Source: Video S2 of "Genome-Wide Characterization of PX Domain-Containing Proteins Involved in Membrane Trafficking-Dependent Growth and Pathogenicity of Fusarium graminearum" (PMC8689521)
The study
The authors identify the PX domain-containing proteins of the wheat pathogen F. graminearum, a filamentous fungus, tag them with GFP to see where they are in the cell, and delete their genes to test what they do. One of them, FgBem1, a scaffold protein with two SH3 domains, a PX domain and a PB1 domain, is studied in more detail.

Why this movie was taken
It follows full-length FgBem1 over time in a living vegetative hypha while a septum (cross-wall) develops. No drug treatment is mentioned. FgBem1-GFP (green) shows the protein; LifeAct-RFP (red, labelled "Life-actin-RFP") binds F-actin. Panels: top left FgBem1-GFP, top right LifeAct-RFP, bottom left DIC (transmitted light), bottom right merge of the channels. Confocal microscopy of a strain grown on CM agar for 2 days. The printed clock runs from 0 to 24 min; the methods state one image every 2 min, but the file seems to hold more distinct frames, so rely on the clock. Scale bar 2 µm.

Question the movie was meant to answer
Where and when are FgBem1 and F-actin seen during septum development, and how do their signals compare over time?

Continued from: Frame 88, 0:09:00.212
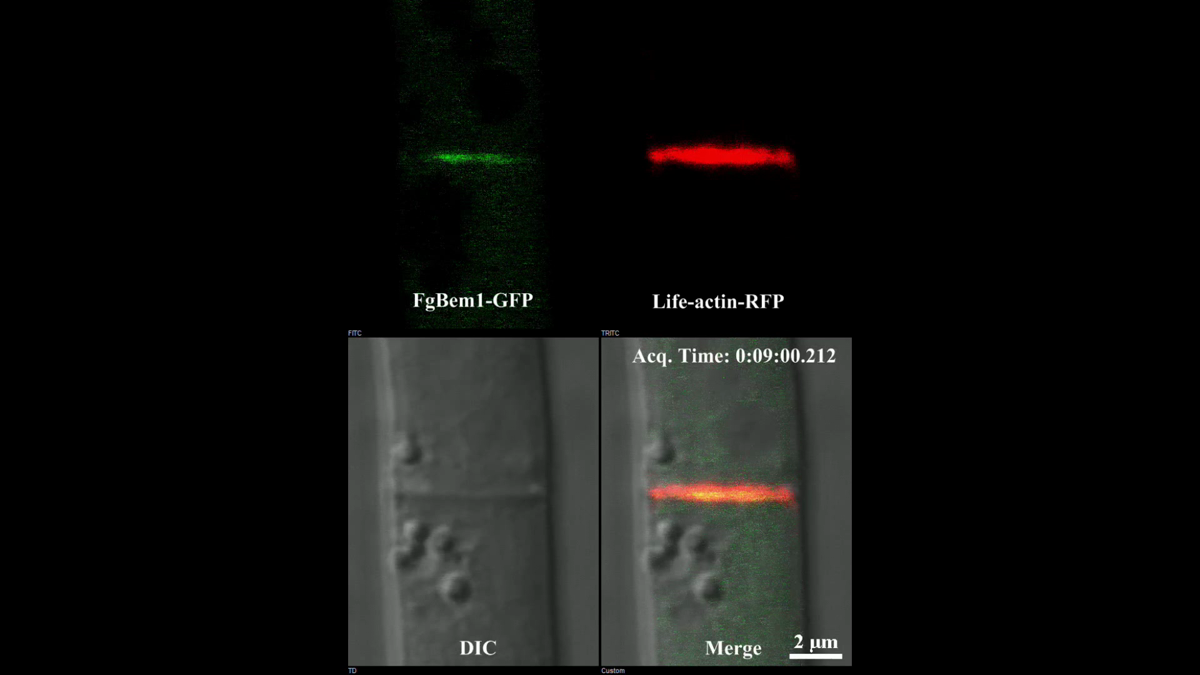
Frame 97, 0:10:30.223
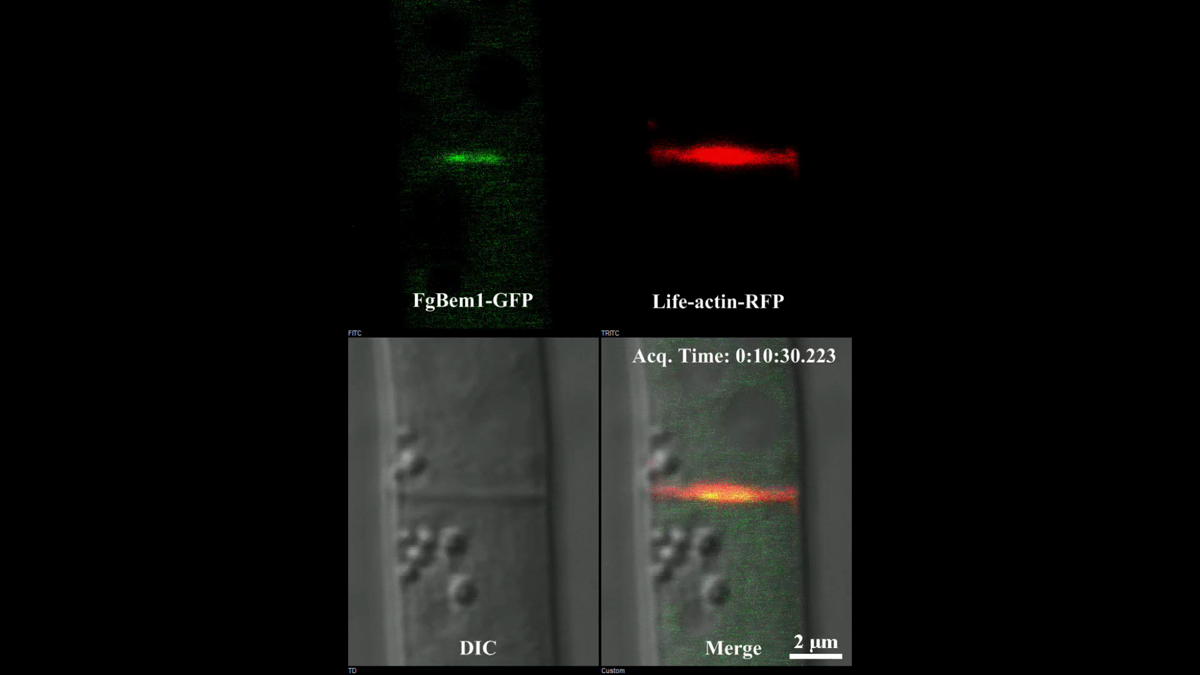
The septum is closing its last opening: the two FgBem1 peaks have moved from about 1.4 to 1.1 µm apart, close to what this image can resolve, and the whole FgBem1 line has shortened from about 3.5 to 2.3 µm. Closure has slowed, since these peaks moved by 0.7 µm or more in each 90 s step between 3 and 9 min but only 0.3 µm now; the ring may be nearing its end point, or the scaffold may be settling behind it. FgBem1 stays bright in the middle, so it is not spreading to line the whole septal membrane.

LifeAct now forms a thick central spindle with thinner, dimmer tails to the side walls, as if filaments behind the closing edge are being disassembled while actin at the centre persists. The wall-side actin seen at 9 min was therefore probably transient. Selective loss of both proteins from the finished outer septum could add to the shared narrowing, but the converging FgBem1 peaks favour continued inward movement of a small ring.

The cross-wall is sharper in DIC, consistent with continuing wall deposition. A tiny cortical actin spot near one septum end could be an endocytic patch.

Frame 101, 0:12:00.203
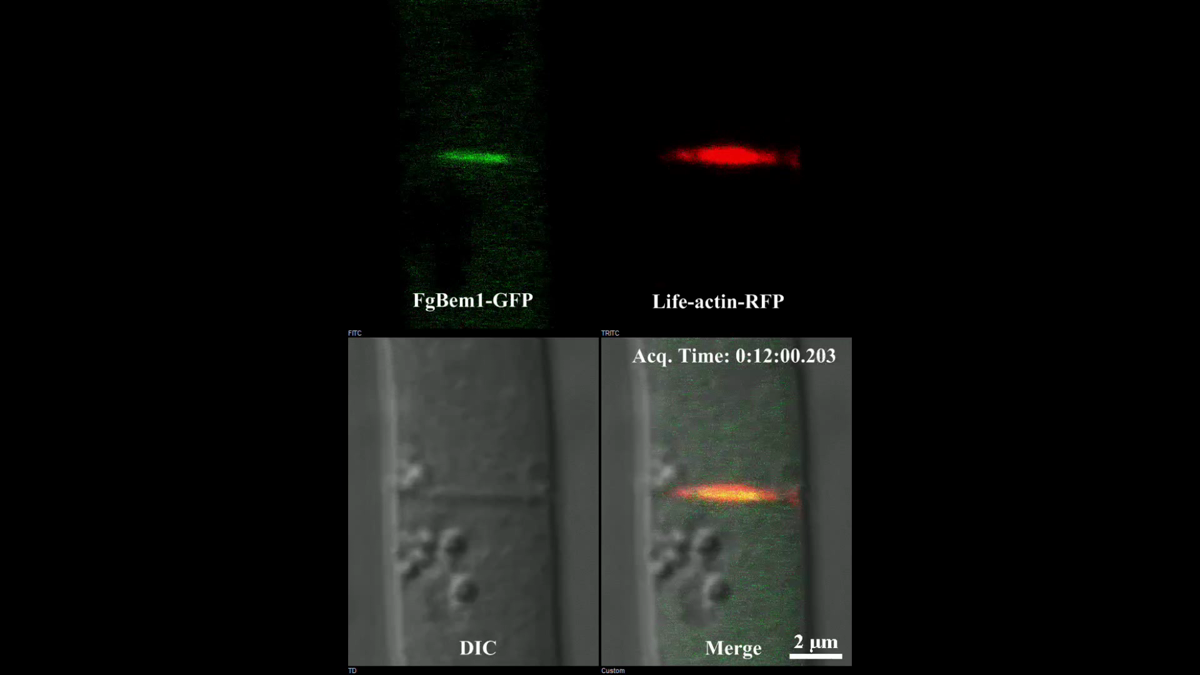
The septum is now clearing F-actin from its outer part while holding actin and FgBem1 at its centre. LifeAct no longer reaches the side wall next to the granules, and on the opposite side a thin, dim gap separates the central spindle from a small forked remnant at the wall. Disassembly at the finished outer septum probably explains this better than sliding inward, because the remnant was left behind; it could mark actin at the junction between septum and side wall.

FgBem1 does not retreat with the outer actin. Its two peaks can no longer be told apart, so any opening left is below what this image resolves, and the scaffold now forms one continuous line that has gained signal by about a fifth. The line measures about 2.8 µm, against 2.3 µm before, a small change given its fuzzy ends. It has stopped shortening, which suggests that inward movement has largely ended and favours scaffold held around the septum's centre, perhaps near a pore that remains unresolved.

The cross-wall looks fainter beside the granules, and the nearest vacuole outline is now smaller and farther from the septum, so a slight focus shift is possible; this need not mean wall loss.

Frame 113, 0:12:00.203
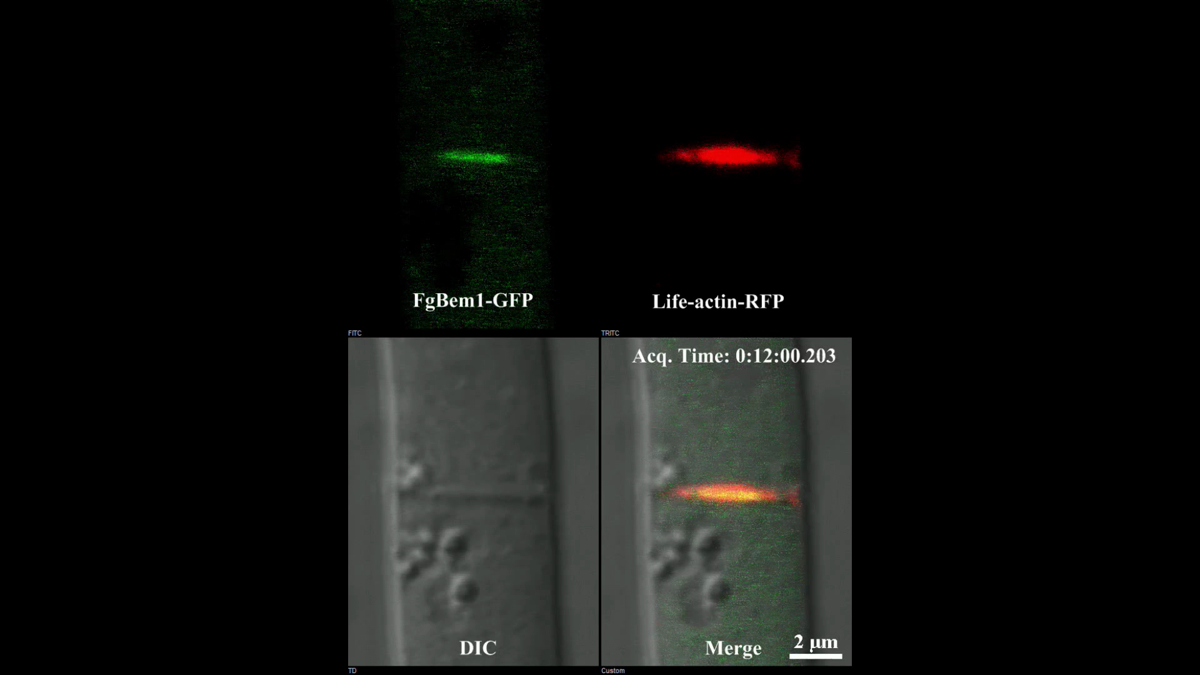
The hypha is still at the same instant: the clock remains at 0:12:00.203, and the central LifeAct spindle, the forked remnant at one side wall, the FgBem1 line and the granules are unchanged. The persistence of that actin remnant therefore does not show that filaments at the wall junction are stable, and the steady FgBem1 line does not show how firmly the scaffold is held.

One reading needs more caution. Near the granules, both the actin and the visible cross-wall stop short of the side wall, so a tilted septum or a small focus shift could account for part of the actin loss I attributed to disassembly there.

The state to carry forward is a septum with F-actin and FgBem1 overlapping at its centre, the actin extending further outward than the scaffold. Whether FgBem1 outlasts the actin remains the test of whether it is held independently, for instance by membrane or proteins around a pore.

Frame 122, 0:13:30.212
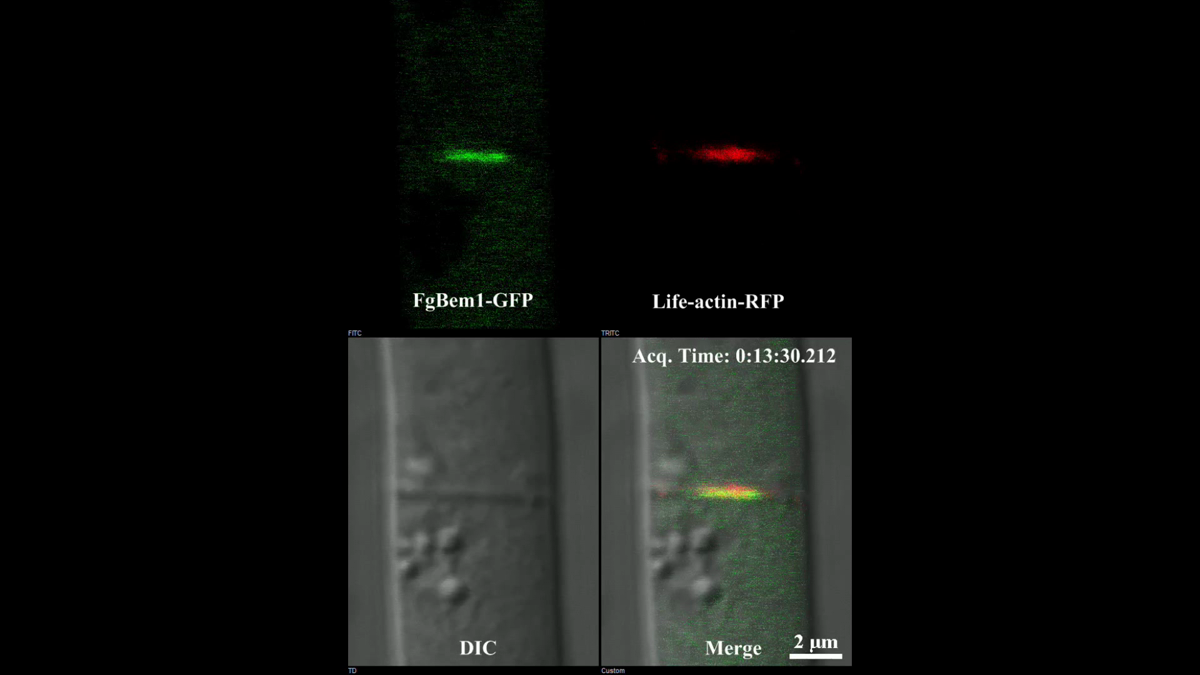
The septum is now dismantling its actin while keeping FgBem1, so the two are separating in time. LifeAct has dropped sharply in 90 s: the thick spindle is a thinner, dimmer central patch about 3 µm long, with only tiny remnants at the two side walls. FgBem1 remains about 2.8 µm long and looks slightly brighter. Red-channel bleaching or a focus shift could contribute to the actin loss, but focus alone should not spare FgBem1 so completely; filament disassembly after constriction is the likelier main cause.

Because FgBem1 holds up as actin falls, bleed-through cannot explain its line. The scaffold also does not need the full amount of actin to stay, and probably binds membrane or proteins around the septum's centre, though some actin persists there.

DIC now shows the cross-wall reaching the side wall beside the granules, so its earlier shortfall was probably a focus effect, and continuing wall deposition may also have helped.

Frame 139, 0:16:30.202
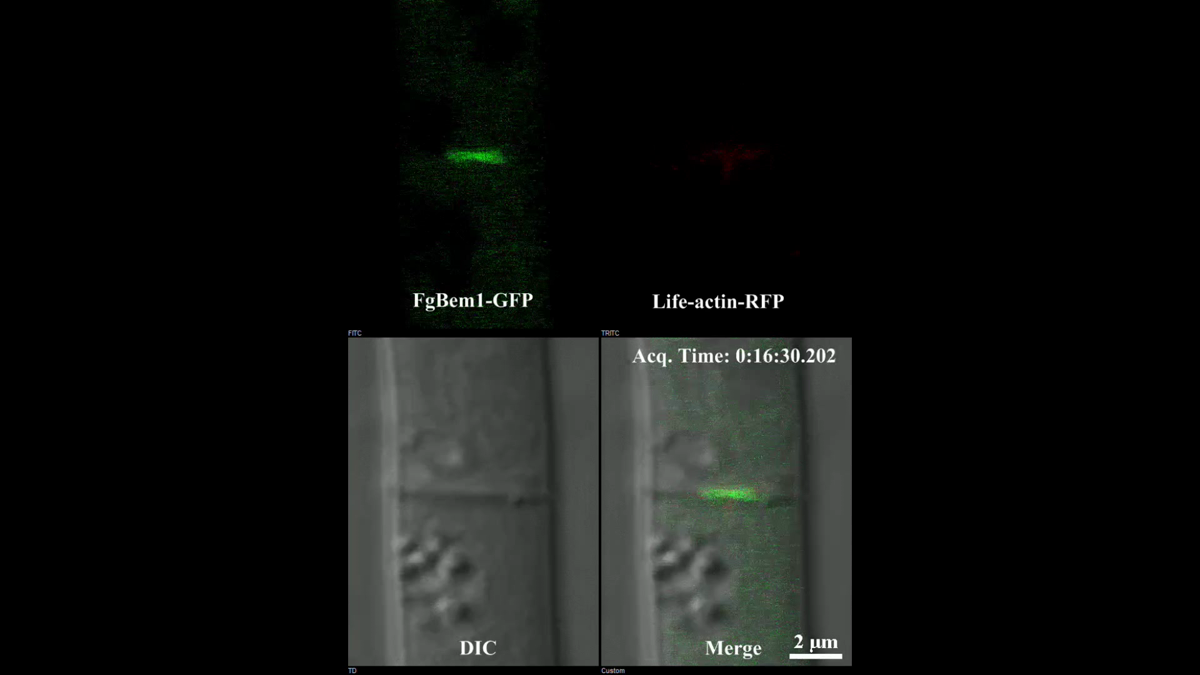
The septum has now lost nearly all its detectable F-actin while FgBem1 stays at its centre, which answers the test set earlier. Most of the LifeAct fell in the first 90 s, with the middle, previously the brightest part, losing most. Now only a faint trace remains, with a short spur into the cytoplasm on the granule side, perhaps a cable or a dispersing filament. Bleaching may add to the loss, but uniform bleaching would not change the pattern this way, so disassembly remains likelier.

FgBem1 does not follow actin, but it is not constant either. It reached its strongest signal at 15 min, when actin was already mostly gone, and has since dropped by about a third while its line shortened from about 2.8 to 2.2 µm. The cytoplasmic haze dimmed much less, so some scaffold has probably left the septum, although a small focus shift could contribute. What remains is bright, so abundant actin is not needed to keep it there. The same study's version without the PX domain also stays at a septum after most actin has faded, so other domains, through septal proteins or membrane contacts, can hold it.

DIC shows the cross-wall persisting, so the wall outlasts the actin that accompanied its building. Vacuole-like compartments lie nearby, and since 15 min a small body has sat against the septum's granule-side face, near the side wall away from the granules; its identity is unknown.

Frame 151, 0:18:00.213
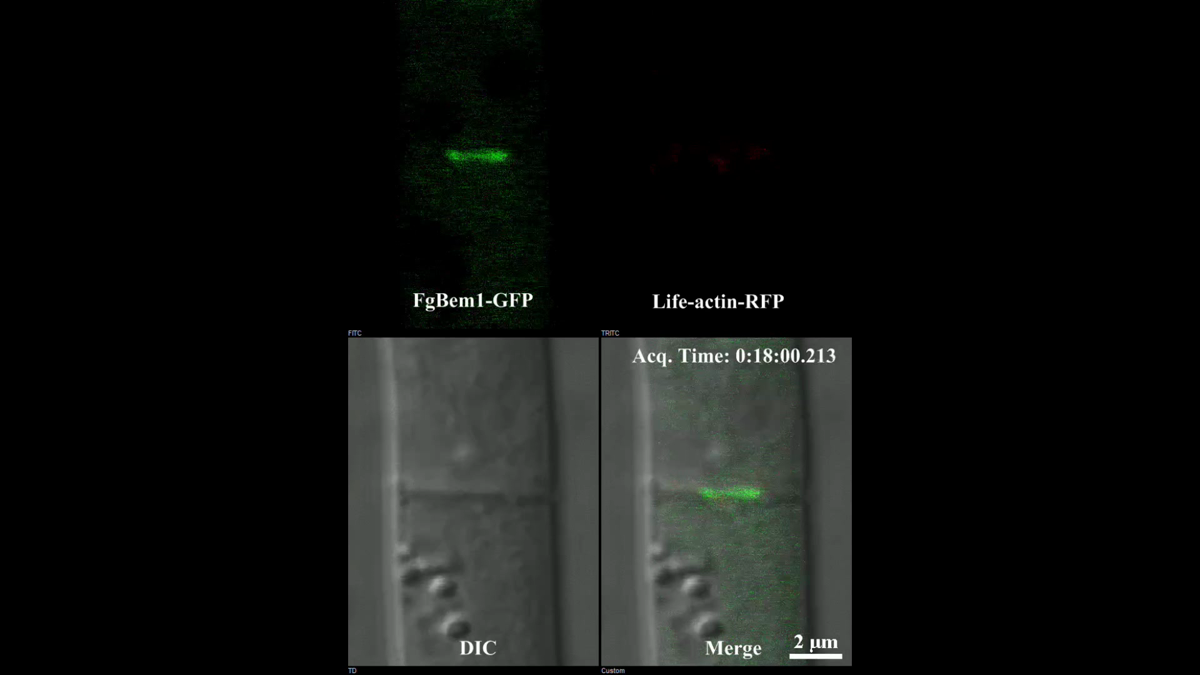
The septum has entered a phase in which FgBem1 stays while the last detectable F-actin breaks up. The faint LifeAct trace and its spur have become a few dim specks along the division plane, near the detection limit, so they could be short filament remnants or small patches. FgBem1 has changed little in amount since its drop at 16.5 min, and its line is about 2.4 µm long, against 2.2 µm before, so the scaffold is not tightening inward.

The FgBem1 line is now clearly brighter at its ends than in its middle: two peaks about 1.5 µm apart stand roughly one and a half times above the stretch between them. A collar or ring cut by the optical plane would produce this, whereas an even disc would not, although one frame cannot show that the pattern lasts. Such a collar would be far wider than the septal pore known from another ascomycete, about 40 nm in Zymoseptoria tritici (PMC5656841), so it probably marks a broader membrane zone rather than the pore rim.

The cross-wall persists in DIC. On the side away from the granules two rounded FgBem1-free areas, probably vacuoles, remain, the larger one farther from the septum. The granules have loosened and shifted away from the septum, so their earlier gathering says little about septum function.

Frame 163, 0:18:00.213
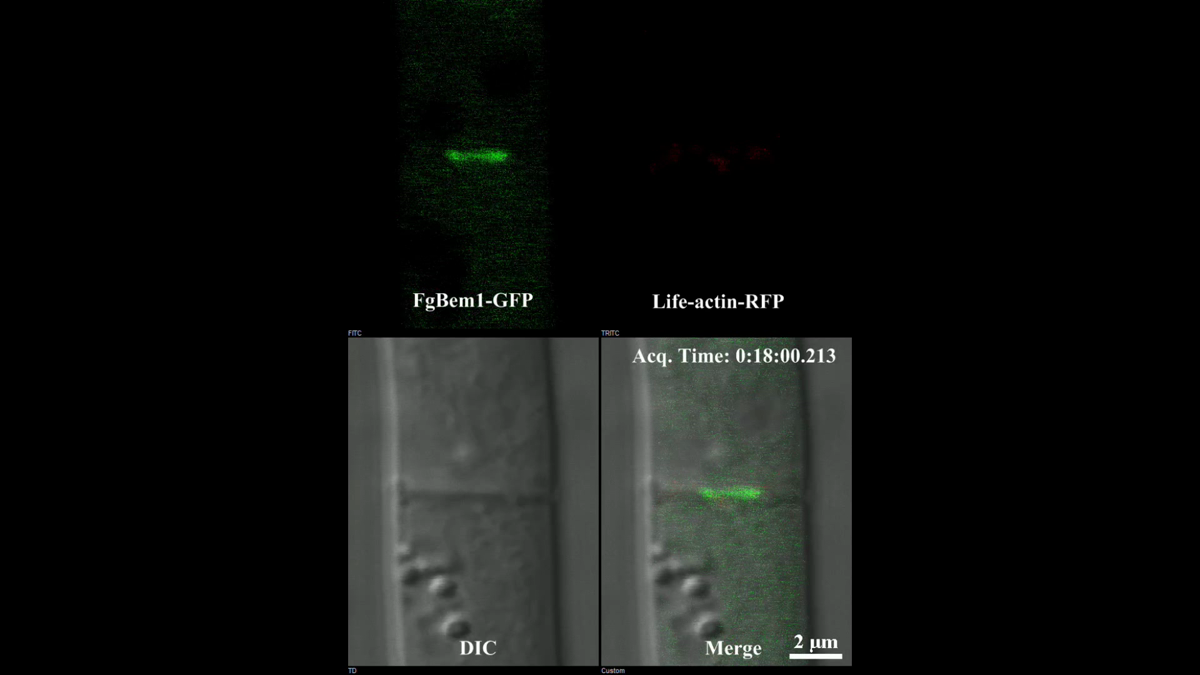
The hypha is still at the same instant: the clock remains at 0:18:00.213, and the FgBem1 line, the dim LifeAct specks, the cross-wall and the granules are unchanged. The specks' persistence therefore does not show that a stable pool of F-actin remains at the septum. The brighter ends of the FgBem1 line are the same pattern seen again, so they add nothing to the case for a collar.

The state to carry forward is a finished-looking cross-wall with FgBem1 at its centre and F-actin near the detection limit. If FgBem1 now fades too, it probably serves the building and early maturation of the septum; if it stays, a longer role there becomes more likely.

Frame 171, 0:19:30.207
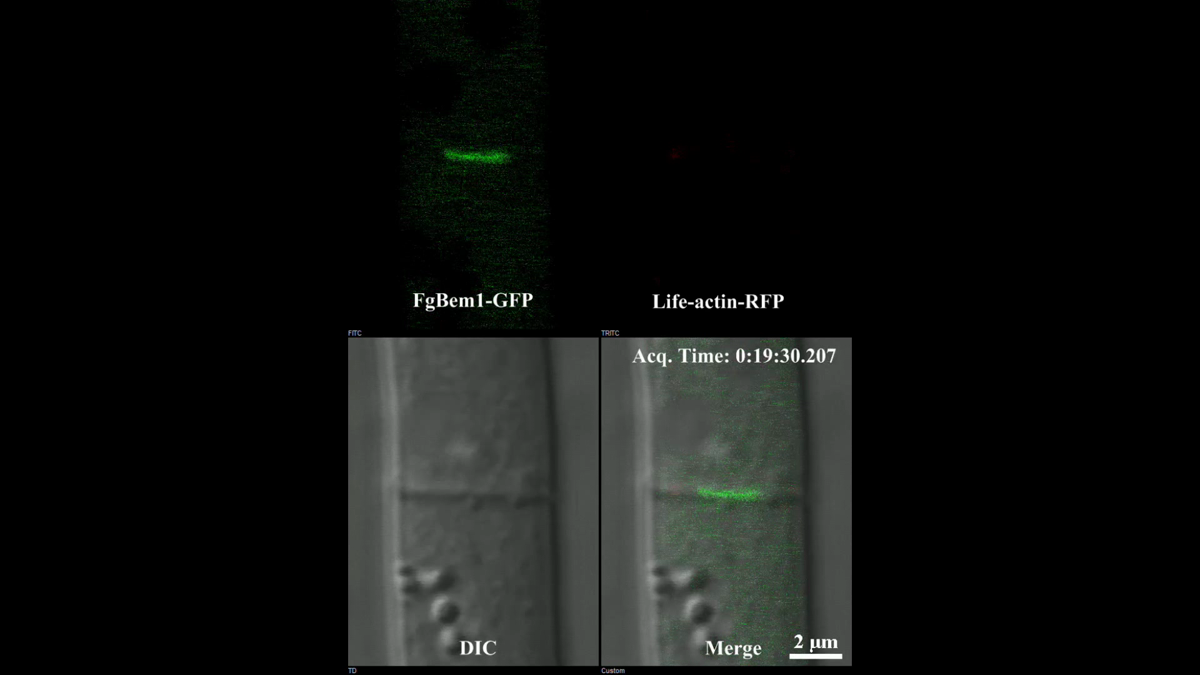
The septum is now holding FgBem1 with almost no detectable F-actin left. The dim LifeAct specks have faded over 90 s to one tiny spot, lying between the end of the FgBem1 line and the nearer side wall, plus traces close to noise. The scaffold's centre therefore has no visible actin to match it, which strengthens the view that membrane lipids or other septal proteins retain it, although filaments too sparse for LifeAct to show could remain.

FgBem1 is at most slightly dimmer, and its line is about 2.6 µm long against 2.4 µm before, within its earlier fluctuations. The brighter ends have evened out, so the hint of a collar cut by the optical plane was not a lasting pattern and loses support.

The cross-wall stays continuous in DIC. The probable vacuoles now lie farther from the septum, while the granules on the other side have shifted slightly away too. Such opposite movements suggest local organelle motion rather than bulk flow through a pore.

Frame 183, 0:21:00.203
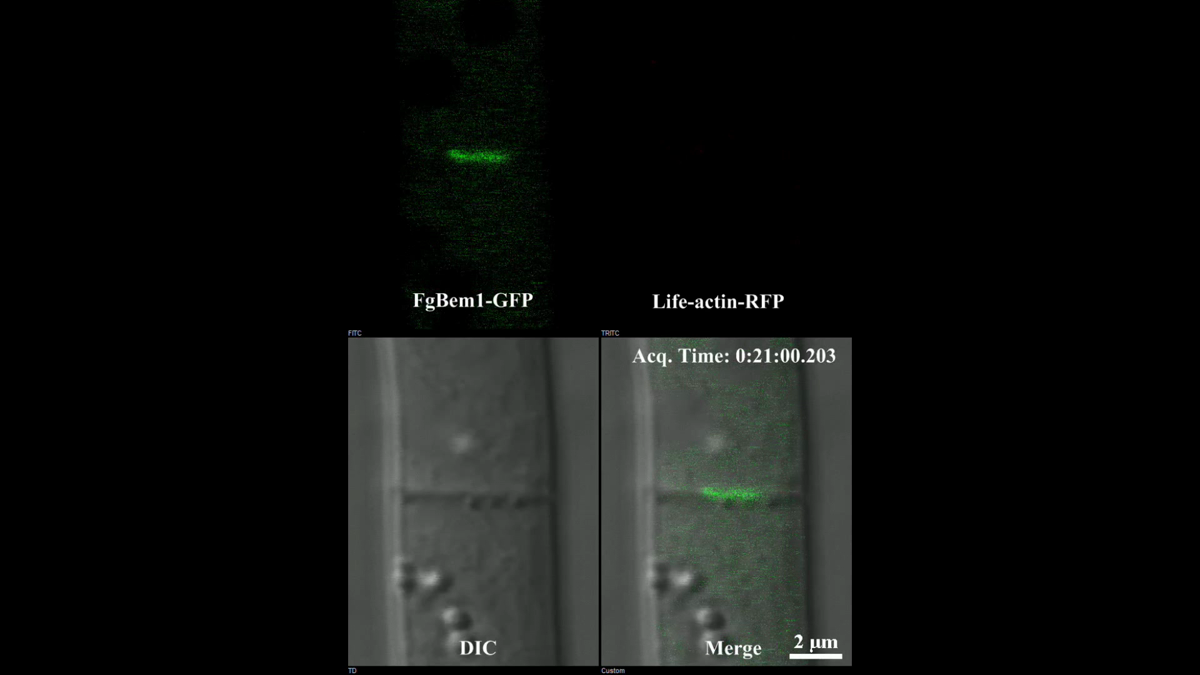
The septum has now lost its last distinct actin spot, while FgBem1 stays at the centre. LifeAct shows only traces near noise, so the scaffold has little or no visible F-actin beside it. FgBem1 has not weakened over these 90 s: its total signal and the cytoplasmic haze are both about the same, and its line is about 2.3 µm long against 2.6 µm, within its earlier fluctuations. The scaffold is therefore not measurably leaving, and bleaching is not eroding it at this pace.

The clearest new feature is in DIC: a row of three small bodies, each roughly 0.4 µm across and about 0.9 µm apart, lies against the septum's granule-side face, from the middle of the septum outward into the half away from the granules. Two of them lie beneath the FgBem1 line and the third just beyond its end. One has been at this face since 15 min and a second was visible 90 s ago, so the bodies have gathered one by one or come into better focus. They could be vesicles, small organelles or Woronin bodies. In the related wheat pathogen Zymoseptoria tritici three to four Woronin bodies wait on each side of a septum, about 0.3 µm from the pore, but they are only about 0.13 µm wide (PMC5656841); without a marker the identity here is a guess. The cross-wall stays continuous.

